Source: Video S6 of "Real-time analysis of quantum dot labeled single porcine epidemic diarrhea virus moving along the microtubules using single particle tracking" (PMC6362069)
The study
The authors label PEDV, an enveloped pig coronavirus, with quantum dots by copper-free click chemistry. They follow single virus particles in live Vero cells and analyse trajectory, velocity and mean square displacement relative to the microtubules.

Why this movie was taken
It is one of several examples of individual labelled viruses filmed in live cells. Vero cells were transiently transfected with a plasmid for EGFP-tagged microtubules (green). About 24 h later they were incubated with quantum-dot-labelled PEDV (strain CV777; red) for 30 min at 4 °C to let virus attach, then imaged by fluorescence microscopy at 37 °C with 5% CO2. Red overlapping green appears yellow to orange. Single panel, a small cropped field, 31 frames, 4 s apart; the printed clock runs from 0 to 120 s. A white circle is drawn in the frames, apparently around the tracked particle; the text does not explain it. No scale bar is visible in the frames shown, and which cell region is seen is not stated.

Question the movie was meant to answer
How does the individual virus particle behave over time relative to the microtubules, in position, direction and speed?

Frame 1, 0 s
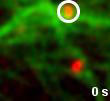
A PEDV particle entering a Vero cell must cross cytoplasm too crowded for free diffusion of anything its size. After spike-mediated attachment, coronaviruses are generally taken up by endocytosis, and the virus-carrying vesicle can be hauled along microtubules, by dynein toward the minus ends (usually near the nucleus) or by kinesins outward. Holding the cells at 4 °C let virus bind while blocking most uptake; at 37 °C, endocytosis and motors can work. The experiment asks whether a particle's path, direction and speed follow the EGFP-marked tracks: motor transport should give directed runs along a filament, with pauses or reversals, while tethering or diffusion should give confined or random jitter.

At the start, the circled virus coincides with a bright, probably bundled stretch of microtubules, where quantum-dot and EGFP signals overlap. A second, uncircled quantum-dot spot, possibly another virus or a cluster, sits in a sparser part of the network beside a fainter strand, with little overlap. The circled particle is therefore placed where it could use a track, but overlap at this resolution cannot distinguish motor attachment from virus on the plasma membrane above the filament. Nor does one frame reveal motion, internalisation or the microtubules' polarity.

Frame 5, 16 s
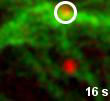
The circled PEDV particle stays associated with the bright microtubule bundle but makes no sustained run. It shifts about half its own width along the bundle over the first 12 s, mostly between 4 and 8 s, then slips partway back by 16 s. Such short back-and-forth steps could come from a motor-linked vesicle pausing or opposed by other motors, but equally from tethered jitter or flexing of the filaments, whose pattern also changes here.

The uncircled particle is at least as mobile. It moves away from the fainter strand in 8 s, crossing rather than following it, then partly reverses. That does not fit a run on that strand; an unresolved microtubule, confined diffusion or membrane motion could explain it. Both particles shift the same way early while that strand stays nearly in place, so channel misregistration may contribute. The circled particle's dimming could be quantum-dot blinking or defocus and is not evidence of uncoating.

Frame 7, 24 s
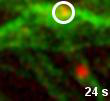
The two PEDV particles now move by different amounts and partly independently. The uncircled one barely shifts until 20 s, then advances about one apparent particle width by 24 s and reaches the fainter microtubule strand, where its edge overlaps the EGFP signal. Its path approaches the strand at an angle, so this is not yet a run along that track. A virus-carrying vesicle could be captured by motors on arrival, but confined diffusion, or motor transport on a microtubule too dim to resolve, would also produce one such step.

The circled particle slips about half its width along the bright bundle by 20 s and then recovers most of that distance by 24 s, adding another reversal without net progress. That fits a tethered particle or a vesicle under opposing motors; the bundle also changes shape, so filament bending may carry it.

From 16 to 20 s the circled virus moves while its neighbour almost stands still, so a common channel offset cannot explain that slip. From 20 to 24 s both step the same way, but the neighbour goes more than twice as far, so at least part of its step is its own.

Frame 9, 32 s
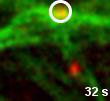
The uncircled PEDV particle does not stay on the faint microtubule strand it had reached at 24 s. It backs away sideways by about half its apparent width by 28 s, with a smaller further shift by 32 s. That weakens the idea of motor capture on that strand and better fits brief contact during confined diffusion, or a still-tethered virus moving with the membrane. By 28 to 32 s a branch of EGFP-marked microtubules descending from the bright bundle is easier to see, ending near the particle at 32 s. A filament may have bent or come into focus there, and it could be the next track, but no run along it has begun.

The circled particle slips about a third of its width back along the bundle by 28 s, then stalls, staying on the filaments with still no net transport. Both particles shift the same way from 24 to 28 s. A third, much fainter quantum-dot spot beneath the arched bundle does not follow them along that direction, so the step is probably real movement of the viruses rather than a channel offset.

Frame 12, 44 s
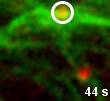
The uncircled PEDV particle heads back toward the faint microtubule strand it had left, moving about half its apparent width by 36 s and again by 40 s, then nearly stopping by 44 s. It halts just below the end of the branch from the bright bundle, which now seems to point toward it. A motor could pull a virus-carrying vesicle along a filament bridging that gap and then pause, but the path is shallower than both visible strands and total progress is only about one particle width. The virus has made paired steps the same way before and then reversed, so confined diffusion, which can revisit the same place, remains as plausible.

The circled particle slips back along the bundle by 36 s, then recovers slightly more by 44 s, still overlapping the microtubules. The particles move oppositely at first, and during their shared second step the faint third spot does not go with them, so channel offset explains neither shift well. Neither virus shows a sustained run.

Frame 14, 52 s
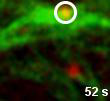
The uncircled PEDV particle reverses after its pause. It barely drifts until 48 s, then by 52 s moves back most of one apparent particle width, away from the end of the branch and toward where it was at 32 s. The outward advance is thus almost cancelled, which weakens the idea of a motor hauling a virus-carrying vesicle steadily one way. A vesicle switching between opposing motors would reverse like this, but so would a virus diffusing in a confined space or held by an elastic tether. Its lower edge still lies close to the faint microtubule strand, while the branch descending from the bundle has faded from view, so no resolved filament guides the move.

The circled particle advances about half its width along the bundle by 48 s, then gives a little back, still overlapping microtubules. A shared channel shift cannot explain the uncircled particle's step, because the circled one moves much less and the faint third spot stays put. The uncircled particle's fainter quantum-dot signal could reflect blinking or defocus.

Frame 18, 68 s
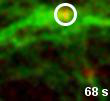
The uncircled PEDV particle now swings back and forth beside the faint microtubule strand, as a vesicle with opposing motors or a virus held in a small space would. By 56 s it jumps outward by slightly more than one apparent width, reversing its 52 s step and returning close to where it paused at 44 s. It drops back about three quarters of a width by 60 s, nearly stalls, and moves out again by 68 s, when its edge overlaps the strand. It crosses the same ground each time without following a resolved filament, so capture on the strand is unproven. Its quantum-dot signal falls to less than half of its 56 s level by 68 s, which blinking or a move out of focus could cause.

The circled particle slips back along the bright bundle to 60 s, holds until 64 s at about the farthest it has retreated, roughly one width behind its 0 s position, then turns and advances about half a width by 68 s. After 56 s the two viruses often shift the same way, but the faint third spot and the microtubules hardly move, so channel offset is an unlikely cause. The reversal of the circled virus therefore looks real, though one step cannot separate a motor switch from diffusion along the bundle.

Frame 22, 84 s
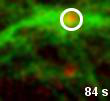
The circled PEDV particle is now returning along its microtubule bundle. Having turned at 64 s, it advances by 72 s and 76 s, gives most of a half-width back by 80 s and regains some by 84 s, ending just beyond its 0 s position and about one apparent width past its turning point. A vesicle whose engaged motors have switched direction would return this way, with slips; diffusion along the bundle could also do it.

The uncircled particle makes its longest directed excursion so far. It first moves outward across the faint microtubule strand by 72 s, then comes back by 76 s and keeps going through 80 s, covering more than one apparent width by 84 s. Those three consecutive steps total between two and two and a half widths, the last being the largest. The run leaves the strand behind, so stable capture there looks unlikely. A dim EGFP band lies along its new heading at 84 s and could be the track, though it is too diffuse to confirm, and a diffusive jump remains possible, especially as the virus has reversed so often. The particles move oppositely from 72 to 76 s and from 80 to 84 s, so these movements are not a shared channel offset.

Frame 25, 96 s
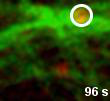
The circled PEDV particle makes its largest net advance across an interval so far, about one apparent width along the bright microtubule bundle. Its biggest single step, most of a width, comes by 88 s; it gives part of that back by 92 s, then recovers and slightly exceeds it by 96 s. This extends its return, and a vesicle with a dominant motor and intermittent slips or opposing pulls would creep this way. The resolved bundle beside it hardly moves during the big step, so filament movement does not carry the virus then. By 96 s the bundle splays and its junction shifts in the same direction, so bending or rearrangement may contribute to the last recovery.

The uncircled particle interrupts its run, backing about half a width toward the faint strand by 88 s. It then moves slightly more than one width the other way by 92 s and nearly stalls, its edge touching the dim EGFP band, which keeps that band a possible track. Both particles reverse at the same times up to 92 s, but their steps differ greatly in size and their net displacements are opposite, so they move largely independently. The uncircled virus's reversals weaken the case for its steady transport.

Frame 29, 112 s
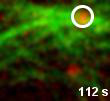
The uncircled PEDV particle now shuttles quickly to and fro. By 100 s it makes its largest single step so far, nearly two apparent widths back toward the faint strand, and pauses beside that strand until 104 s. It then runs away from it again by about one and a half widths by 108 s and regains about half a width by 112 s, for a net shift of about one width toward the strand. Its quantum-dot signal also brightens by 100 s, so the earlier dimming was at least partly reversible, as blinking or refocusing would be. With 4 s between frames I assume the spot is the same particle across this jump. The positions fall close to one line, so this could be bidirectional movement on one track; vesicles carrying both dynein and kinesin run, pause and reverse in reconstituted systems (PMC10662051). The dim EGFP band lies nearby but does not clearly match the path, and diffusion in an elongated space is still possible.

The circled particle stays on the bright bundle with only small shifts, reaching its farthest point along it by 108 s. It moves far less than its neighbour, ruling out channel offset as the main cause of the shuttling.

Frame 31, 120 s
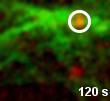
The circled PEDV particle slips back after its long return. By 116 s it moves about half its width backward and slightly across the bundle, then recovers a little by 120 s, still overlapping EGFP. The descending branch shifts the same way by a smaller amount by 116 s, while the junction and the bundle on either side stay nearly in place. Filament movement could therefore account for part of the slip but not clearly all of it; a pull by opposing motors or loose coupling to the filaments remains possible.

The uncircled particle goes the opposite way by about half a width, then nearly stalls, so whole-field drift cannot explain both. It extends its recovery from the 108 s reversal, as a bidirectional vesicle could, though its track remains unresolved and diffusion possible.

Over 120 s, the circled virus keeps to its bundle: it retreats about one width by 64 s, then returns past its start and ends about one width beyond it, stepping unevenly with slips. Its neighbour swings to and fro and ends near where it began. Motor transport is plausible for the circled virus, but neither motor identity nor internalisation is established.

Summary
After binding a Vero cell, PEDV must cross crowded cytoplasm. A coronavirus taken up by endocytosis can ride in a vesicle that motors pull along microtubules. This movie shows two bright quantum-dot-labelled particles doing different things. The circled virus overlaps the bright microtubule bundle throughout and goes out and back along it. With reversals, it retreats about one apparent width by 60–64 s. It then turns, passes its 0 s position by 76–84 s and by 108 s lies just over two widths from its turning point. It slips back about half a width by 116 s.

The uncircled virus lies in sparser network. It takes bigger steps but reverses repeatedly, ranging over about three widths along one line and ending within half a width of its start. The circled particle made the larger net displacement despite smaller steps. The network also reorganised, as an arched bundle became a splayed junction.

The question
Partly. The circled virus follows the microtubules in direction: nearly all its movement lies along the bundle, with an outward retreat and a longer return, in typical steps of about a quarter width per 4 s and at most just under one width. The authors describe this movie as movement along microtubules with a return. Its largest step, by 88 s, occurs while the neighbouring filaments hardly shift, which favours movement along them over simple carriage by a bending bundle. Yet its mean square displacement grows roughly in proportion to time over lags up to about 40 s, so frequently reversing transport and diffusion along the bundle both fit. The uncircled virus's mean square displacement soon flattens, as for a confined particle, and it follows no resolved track. A faint third spot stays nearly still through the middle of the movie, so channel offset is not the main cause of these movements there. Without a scale bar, speed is only relative; internalisation and motor identity are not shown.

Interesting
First, the circled virus turns round at 64 s without leaving its bundle. Other work on PEDV in Vero cells saw bidirectional movement on one microtubule, with dynein and kinesin-1 cooperating (PMC7872075), so a motor switch is plausible. I am fairly sure of the return, unsure of its cause. Faster tracking with a motor marker, and inhibition of dynein or kinesin-1, would test it; microtubule plus-end markers would give the direction.

Second, the uncircled virus returns almost to its start. This could mean opposing motors on one vesicle, or confinement in a cage or elastic tether. The flattened displacement curve favours confinement, but a vesicle reversing often would look similar. Faster tracking with nocodazole would distinguish these.

Third, the microtubules rearrange beneath the virus: the 0 s arch becomes converging arms by 96–120 s. Sliding or bundling could carry attached cargo, though focus change could contribute. I am fairly sure of the changed pattern, not its cause. Photobleached marks on the microtubules would separate sliding from transport.

Fourth, the uncircled particle's quantum-dot signal falls to about a quarter of its starting level by 92 s, then recovers to about two thirds at 100 s. Recovery argues against simple label loss; blinking or movement in and out of focus is more likely. Three-dimensional tracking with membrane and endosome markers would test whether depth change accompanies uptake.

